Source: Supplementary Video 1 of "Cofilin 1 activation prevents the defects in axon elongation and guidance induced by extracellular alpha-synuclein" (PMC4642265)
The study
The authors culture hippocampal neurons from embryonic day 18 mice, expose some of them to alpha-synuclein (wild-type or A30P mutant) added to the medium, and test how this affects the actin cytoskeleton, axon growth, axon guidance and recovery from laser injury.

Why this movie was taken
It illustrates the live imaging used to follow the behaviour of the axon in neurons at 2 days in vitro. It is a single-panel, transmitted-light (bright-field) movie taken with a 40x objective; there is no fluorescent marker, so grey levels show cell shape only. No laser injury is described for this movie. Whether this neuron received alpha-synuclein is not stated. The methods give one frame every 1 or 2 min (2 min for this type of experiment); the legend's 10 frames per s is probably the playback rate. No clock is printed, and the total real duration is not stated. Scale bar 10 µm.

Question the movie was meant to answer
How do the shape and outline of the axon, along its length and at its tip, change over time in a young neuron?

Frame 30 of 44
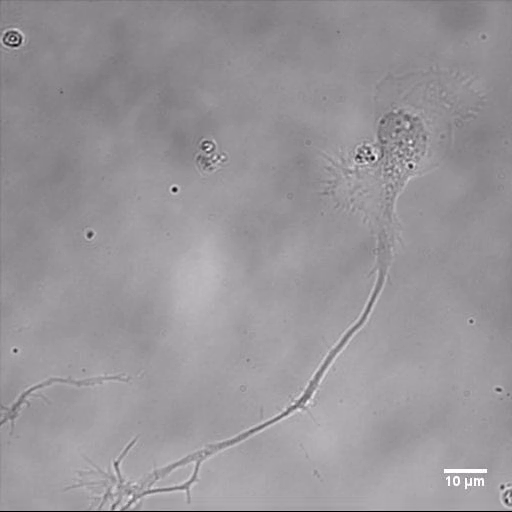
This young hippocampal neuron has already polarised: its cell body sends out one dominant process, about 100 µm long, the axon, and that axon is carrying an actin wave outward. Actin waves are growth-cone-like swellings known to form at the neurite base and travel to the tip at about 2-3 µm/min (PMC5741660). Here the frilled swelling with fine filopodia at the mid-shaft bend is such a wave: in the preceding frames of the file the same frill formed at the axon base and crept outward, about 2.7 µm per frame over the last ten. Behind it the shaft is about 1.2 µm thick, against 0.8 µm ahead. No marker reports actin, so actin is inferred from shape and motion. The study asks whether added alpha-synuclein disturbs actin machinery; this neuron's treatment is not stated.

The neuron looks healthy and attached. Its granular soma is flanked by broad, thin veils with spiky margins, so protrusion is not confined to the axon. The shaft ahead is smooth and unbeaded, arguing against degeneration. Further out, a side process leaves the shaft, and the distal end splays into filopodia, probably the growth cone, partly cut off by the field edge. A neighbouring neurite ends nearby.

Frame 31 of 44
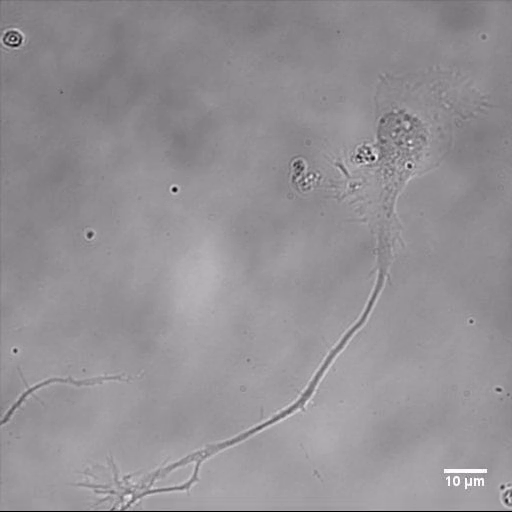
The axon's wave pushes on past the bend while losing its filopodia. The frill shrinks and its crest moves only about 2 µm, but the shaft just beyond the bend thickens from about 0.8 to 1.1 µm, so the swelling now runs ahead of the fading frill. Behind the wave the shaft thins slowly. In other hippocampal neurons actin waves widen the neurite and leave room for more microtubules to polymerise (PMC4805541); this widening fits, although microtubules are not visible here. The shaft keeps its course.

Beside the soma, the veil nearest the axon base draws inward. It leaves fewer, more separate spikes, perhaps retraction fibres, and gains a short thick ridge and a granular patch. Local contraction could fold the membrane this way, although material settling on it is possible. A debris cluster has drifted about 20 µm to this margin.

The side process loses its downward prong, and the growth cone's sturdy upright spike is gone while other filopodia are rearranged. The wave is still about 40 µm away, so this is the tip's own exploration. The neighbouring neurite also loses a frilled patch and shows a fine new filopodium.

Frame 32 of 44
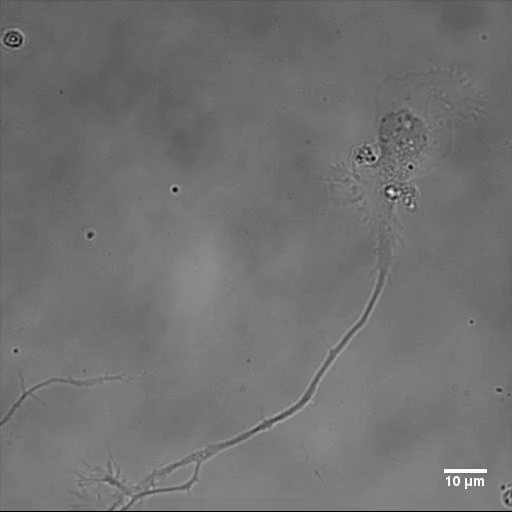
The axon's wave leaves the bend and shows again as a spiky thickening about 10 µm further out, at the base of an existing filopodium. The frill at the bend has almost gone, and the stretch between the two stays thicker than before the wave came, so old and new swellings belong to one moving disturbance rather than to separate bursts. The wave now travels mostly as a swelling with few filopodia; its membrane is probably being pushed out less, though the cause cannot be seen. Nearer the soma a small bump reappears: it is a kink that was there before the wave passed, and it shows again as the shaft slims down.

At the distal end, the splayed growth cone condenses into a short, thicker arm still crowned with filopodia. Membrane has probably been drawn in around a core, without clear net advance.

The soma-side veil loses its thick ridge and granular patch, so these were transient, perhaps a ruffle or drifting material. The debris cluster has jumped about 22 µm to the axon base, supporting drift and hiding that stretch.

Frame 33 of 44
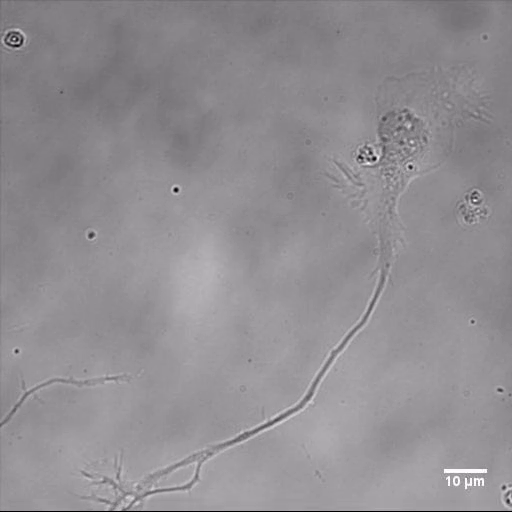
The axon's wave advances again: its thickening appears about 5 µm further toward the tip, leaving behind the filopodium that marked its earlier position. Around the bend, which the wave has left, the shaft slims further. A passing organelle would not leave this slowly fading widening, so an outward actin wave is the best reading. Averaged over several frames it gains 3-4 µm per frame, which at 1-2 min per frame overlaps the 2-3 µm/min known for waves in other hippocampal neurons (PMC5741660).

The growth cone reopens from its compact arm into several diverging filopodial arms, so the condensation was reversible. Actin protrusion has probably regained ground over contraction, but net advance is unclear.

Beside the soma, the veil forms a few straight, thick, radial ridges, perhaps bundled actin or membrane folds. The opposite veil also has bolder marginal spikes. The debris cluster leaves the axon base, confirming that it was loose, and reveals an intact, smoothly tapering axon base. The neighbouring neurite's side filopodia shorten.

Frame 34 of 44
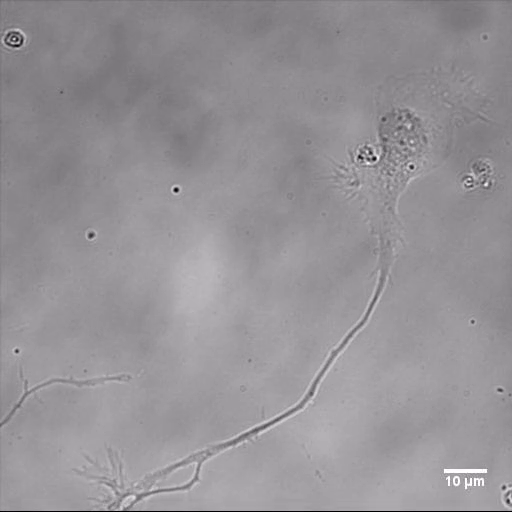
The axon's wave moves on another 3-4 µm and begins to sprout again: short spikes fringe one side of the shaft just beyond the place where the smooth thickening was. The shaft there is slightly widened, while the stretch around the previous position slims, so the wave is faint but has not stopped. A small dense spot now stands out at the bend, in the wake of the wave; it could be an organelle or a new local swelling.

The growth cone gathers its diverging arms into a tighter fan of filopodia that rise from a common base, yet their tips reach about as far as before. Filopodia have probably been rebuilt and swung sideways without the axon gaining ground.

Beside the soma, the thick radial ridges give way to a dense brush of finer spikes around a compact patch, so the ridges were short-lived, more like folds or transient actin bundles than stable fibres. The opposite veil loses most of its bold spikes but extends one long one. The neighbouring neurite's upright filopodium lengthens slightly, so each margin remodels on its own schedule.

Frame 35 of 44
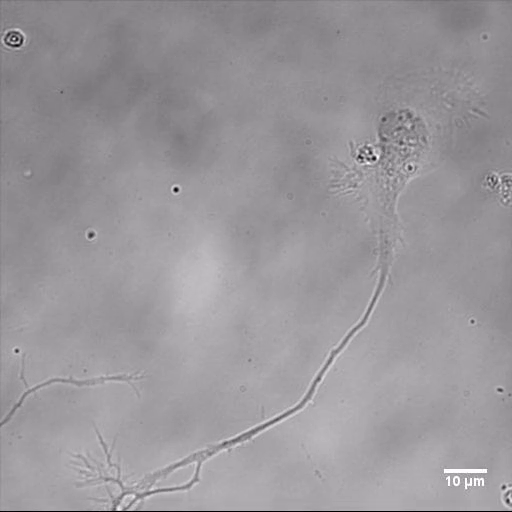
The axon's wave nears the branch point: its fringe of short spikes and a dark thickening have moved about 4 µm further out and now lie just short of where the side process leaves. The shaft thickens slightly here and slims where the wave has passed, so the change of calibre travels with the wave.

The dense spot has left the bend and lies about 4 µm nearer the soma, just as dark as before. It moves against the wave, so an organelle carried back along microtubules fits better than a stationary swelling.

The growth cone spreads its tight fan into slender, branched arms, with one filopodium reaching about 5 µm beyond the previous upper tips. The membrane between the arms has probably been drawn back while actin bundles kept growing at their tips, without clearly carrying the shaft forward. The neighbouring neurite also becomes more active: its blunt tip sprouts several filopodia, and its upright filopodium lengthens again. Whether either tip senses the other cannot be told.

Beside the soma, the veil loses its longest fine spikes and regains thicker ridges, while the opposite veil shortens its long spike and gains several stout ones.

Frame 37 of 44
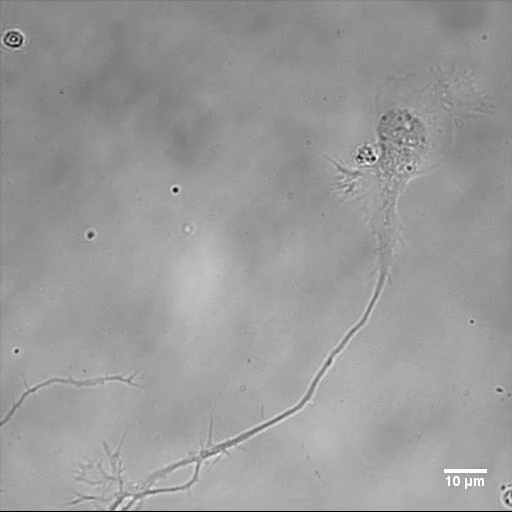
The axon's wave reaches the branch point and flares. Short spikes first fringe both sides of the shaft just before it, then one upper spike lengthens into a straight filopodium 7-9 µm long, at a speed that fits actin assembly at its tip. The site lies about 7 µm beyond the previous fringe after two frames, which keeps the wave's pace, so this is its arrival rather than a separate burst. Why it regains its filopodia here cannot be told; the broader shaft at the branch may give it more membrane and adhesion.

The dense spot pauses, then moves about 5 µm further toward the soma. This strengthens the organelle reading, probably dynein-driven stop-and-go transport.

The growth cone trades reach: its long upper filopodium withdraws while a lower arm extends about 4 µm, without clear shaft advance. The neighbouring neurite loses most of its upright filopodium, and its tip settles into a simple fork, so its lengthening was temporary.

Beside the soma, the near veil gathers into a compact patch, then sends out one long, thick spike, as the opposite veil's stout spikes give way to finer ones.

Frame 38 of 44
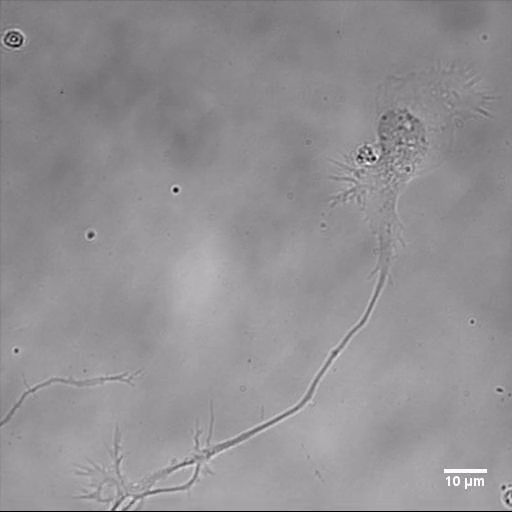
The axon's wave arrives on the branch point and touches both paths beyond it. The fringe on the soma side has largely cleared, small bumps appear on the main shaft just past the branch, and short spikes appear at the root of the side process. The first filopodium lengthens to about 10 µm, and a second, kinked one about 7 µm long rises beside it, so protrusion peaks here. That the wave runs into the side process suggests that this process shares the axon's cytoplasm.

The dense spot moves another 2-3 µm toward the soma and now sits at a slight kink in the shaft, continuing the retrograde organelle reading.

The growth cone gathers its upper branches into one sturdier arm, while its lower filopodia shorten and curve around a rounded loop, perhaps a membrane edge or arms that have met. The shaft does not visibly advance.

Beside the soma, the near veil's single long spike gives way to a fan of several, and the opposite veil's marginal spikes become bolder again.

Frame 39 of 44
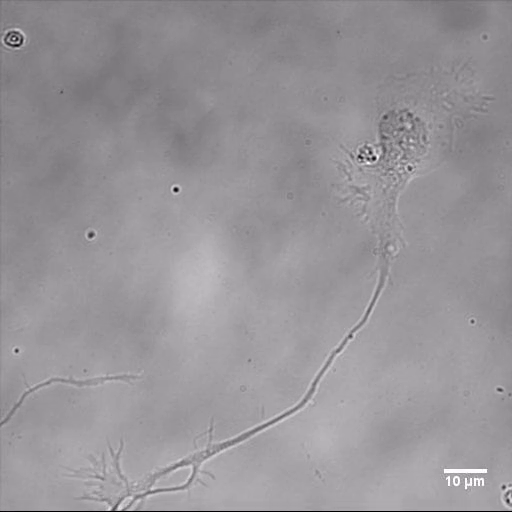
The axon's wave moves off the branch point and into the side process, which now carries a row of outward filopodia 3-7 µm beyond its root. Behind it, the first branch-point filopodium shortens by about 3 µm and the second collapses into a low curve against it. Protrusion ahead and collapse behind are what a travelling zone of actin assembly should leave; in other hippocampal neurons myosin IIB is concentrated at the rear of such waves (PMC5741660), which could explain the collapse, though it is not visible here.

The growth cone loses its rounded loop and reopens into a branched fan. Its side arms reach 2-3 µm further while its upper arm shortens, again without shaft advance.

The dense spot travels another 5 µm toward the soma and leaves the kink behind, so the kink belongs to the shaft and the spot is more clearly a moving organelle.

Beside the soma, both veils lose their long, straight spikes; the near veil keeps short, buckled ones, as if drawn inward. A rounded body about 3 µm wide appears at the axon base, possibly a vacuole, a bleb or drifting material. The neighbouring neurite's fork closes to a single tip.

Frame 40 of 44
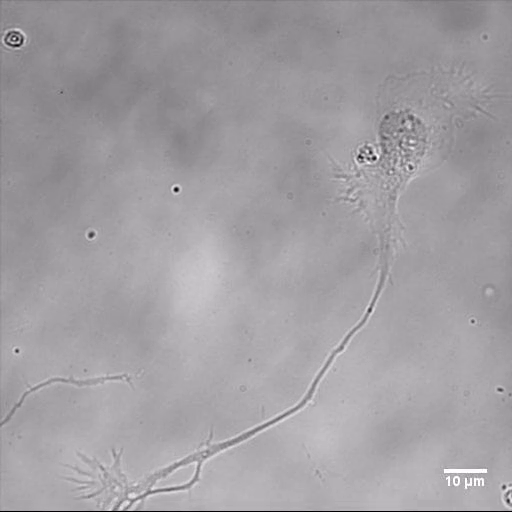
The axon quietens where the wave has just passed. At the branch point the first filopodium loses another 2 µm, and the side process withdraws its new filopodia, so each stretch protrudes only while the wave is there. No clear crest can be seen further out, so the wave has either faded or gone on as a low swelling.

The veil opposite the axon swings back toward protrusion: it sends out long, straight spikes, one reaching the field edge at least 4 µm beyond the earlier tips. Actin assembly has probably regained ground over rearward pull. The near veil's buckled spikes also straighten, and one extends a fine tip. The growth cone gathers its branched arms into a fuller fan around a broader membrane web; its upper arm shortens, without shaft advance.

The dense spot moves about 7 µm toward the soma, its longest step so far, fitting retrograde transport with fewer pauses. The rounded body has left an intact axon base, which favours drifting material over a vacuole or bleb. The neighbouring neurite's tip forks again.

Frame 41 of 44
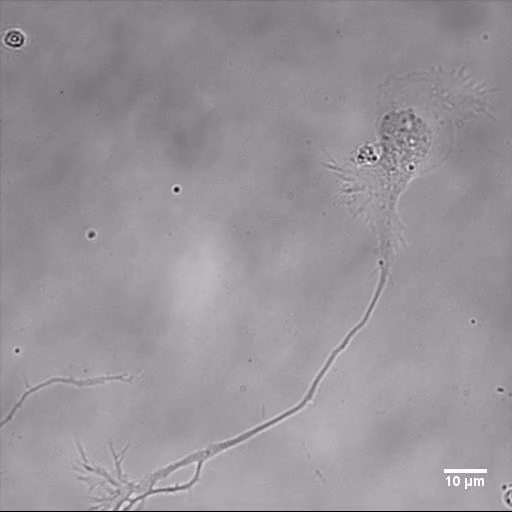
The axon appears to carry its dense organelle nearly back to the cell body. The spot jumps about 11 µm, its longest step yet, to the flared axon base, and the shaft behind it is smooth. Averaged over 1-2 min, that is roughly 0.1-0.2 µm/s, plausible for dynein-driven transport with pauses. Autophagosomes are known to form in distal axons and travel to the soma (PMC11455771), so it could be one, or a late endosome or lysosome, but without a marker this is a guess. It also lies toward one edge of the base, so its identity across this long step is less certain.

The branch-point filopodium collapses to a faint stub, completing its withdrawal without forming a branch. Small bumps appear on the side process about 11 µm beyond its root; they may be the faint crest of the wave, still moving tipward.

The growth cone draws back the web of its fan and concentrates protrusion into two branched arms, which reach about 3 µm further while side filopodia shorten. The shaft does not visibly advance.

The veil opposite the axon loses its longest spike, so that rebound was brief, while the near veil's spikes become straighter and bolder.

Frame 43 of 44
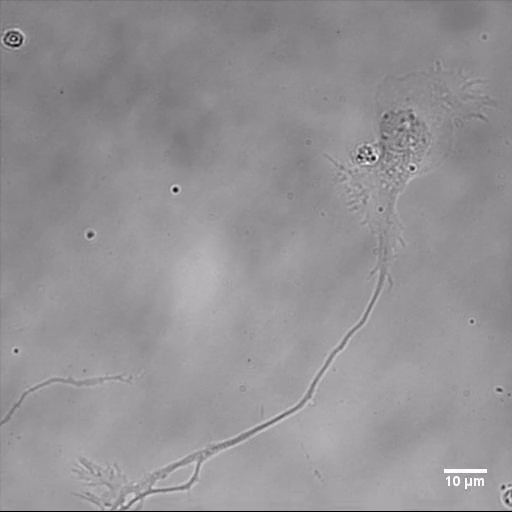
The axon delivers its dense organelle into the cell body's flared base. The spot makes another step of about 11 µm, then only 1-2 µm, so it has probably left the parallel microtubule track of the shaft, paused or been captured. This steady inward course supports retrograde transport and makes the spot's identity across the earlier long step more secure.

The growth cone pulls back its two upper arms by about 5-6 µm, first thickening one side into a dense bundle, then reopening as a fan of short filopodia. Its sideways reach barely changes, so this is local withdrawal, probably by rearward pull, rather than shaft retraction. Growth cones elsewhere retract briefly as an actin wave arrives (PMC5741660), and the wave was heading here. That link is only a guess, because the arms withdrew by a similar amount earlier, while the wave was still mid-shaft.

Beside the soma, the near veil buckles inward and then re-extends a fine spike; the opposite veil also fades before regaining bold, curved spikes. This time the two margins roughly coincide, though one episode does not show coupling. The short filopodia that flank the axon base grow bolder and curve, while the neighbouring neurite loses its upright filopodium.

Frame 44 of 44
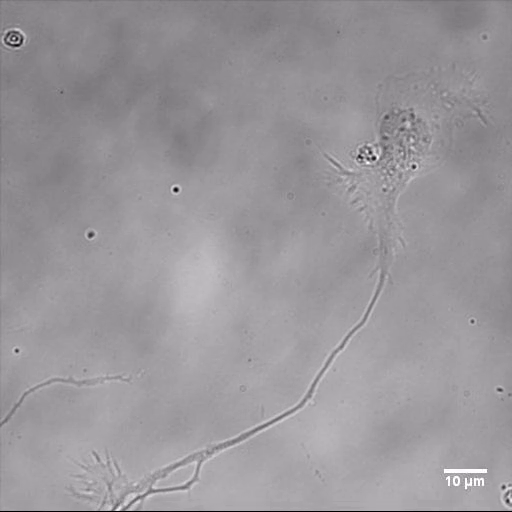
The axon's dense organelle probably resumes its inward journey. The spot leaves the flared base, and a similar one appears about 5 µm deeper, among the soma's granules. The earlier slowing therefore looks like a pause rather than final capture, although its identity is less certain in this crowded cytoplasm.

The growth cone swings back to protrusion: its short, curved filopodia become a wide fan of straighter ones, with upper tips about 2 µm further out. Actin assembly has probably regained ground over rearward pull, still without visible shaft advance. Growth cones elsewhere also enlarge when a wave merges with them (PMC5741660), but no wave crest can be seen entering this one.

The near veil gathers its upper margin into one thick spike reaching about 2-3 µm further, perhaps bundled actin or a fold, while the opposite veil loses most curved spikes and keeps one stout one. The margins thus diverge again, weakening any hint of coupling. The filopodia flanking the axon base shorten.

Across these frames the axon kept its course while a wave of protrusion and widening ran outward along it and an organelle ran inward; behind the wave the shaft is thin and smooth again.

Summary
A polarised hippocampal neuron sends a growth-cone-like actin wave outward along its axon while its tip and soma veils are continually rebuilt. I followed frames 30–44, about 14–28 min at 1–2 min per frame, and used the earlier frames of the file for the wave's origin.

The wave formed at the axon base by about frame 9, lingered there until about frame 19, and reached the bend by frame 30. It ran as a low swelling in frames 31–35, flared at the branch point in frames 36–38 and entered the side process in frames 38–39, then faded from clear view. Filopodia rose as it came and collapsed after it passed; the longest, about 10 µm, was a stub by frame 41 and formed no branch.

The growth cone condensed (frame 32), reopened (33), spread slender arms (35), gathered into a webbed fan (40), withdrew its upper arms (43) and fanned out again (44), without clear net advance. Meanwhile a dense spot, probably an organelle, moved from the bend (frame 34) to the axon base (41–43) and probably into the soma (44).

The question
The axon's outline changes mainly because one wave travels along it toward the growth cone. Between frames 20 and 39 the wave moved about 58 µm, averaging 3.2 µm per frame. At 1–2 min per frame that is 1.6–3.2 µm/min, overlapping the 2–3 µm/min known for actin waves (PMC5741660). The shaft swells from about 0.8 to 1.1–1.6 µm as the wave passes and slims again over the next several frames. The rest of the shaft keeps its course and does not bead. The tip changes independently, switching between compact, branched and fan-like forms within single frames.

Net elongation cannot be judged well, because the tip is partly cut off and the interval is short. Without a marker, actin is inferred from shape and motion. With treatment unstated and no comparison, the movie cannot show an alpha-synuclein effect.

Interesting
1. The wave widens the shaft and leaves a fading wake. In other hippocampal neurons such widening makes room for microtubule growth and kinesin transport (PMC4805541). I am confident of the outward wave and the widening, not of what they carry here. LifeAct and EB1 imaging together would test it. Whether its arrival caused the growth cone's withdrawal in frames 41–43 is a guess, because similar withdrawal occurred in frames 30–31 while the wave was still at the bend.

2. The axon probably carries a dense organelle about 50 µm to the soma in roughly 10–20 min (frames 34–44), with pauses, opposite to the wave. This could be dynein-driven return of a lysosome or autophagosome. I am fairly confident of inward movement, less so of its identity. LysoTracker or LC3 imaging at 1 s intervals, with dynein inhibition, would test this.

3. The side process leaves the shaft and meets or crosses the growth-cone region, largely keeping its shape. The wave's filopodia ran onto it in frames 38–39, and faint bumps appeared further along it in frame 41. This favours a branch of this axon over another cell's neurite in contact, with moderate confidence. Sparse membrane labelling would settle ownership.

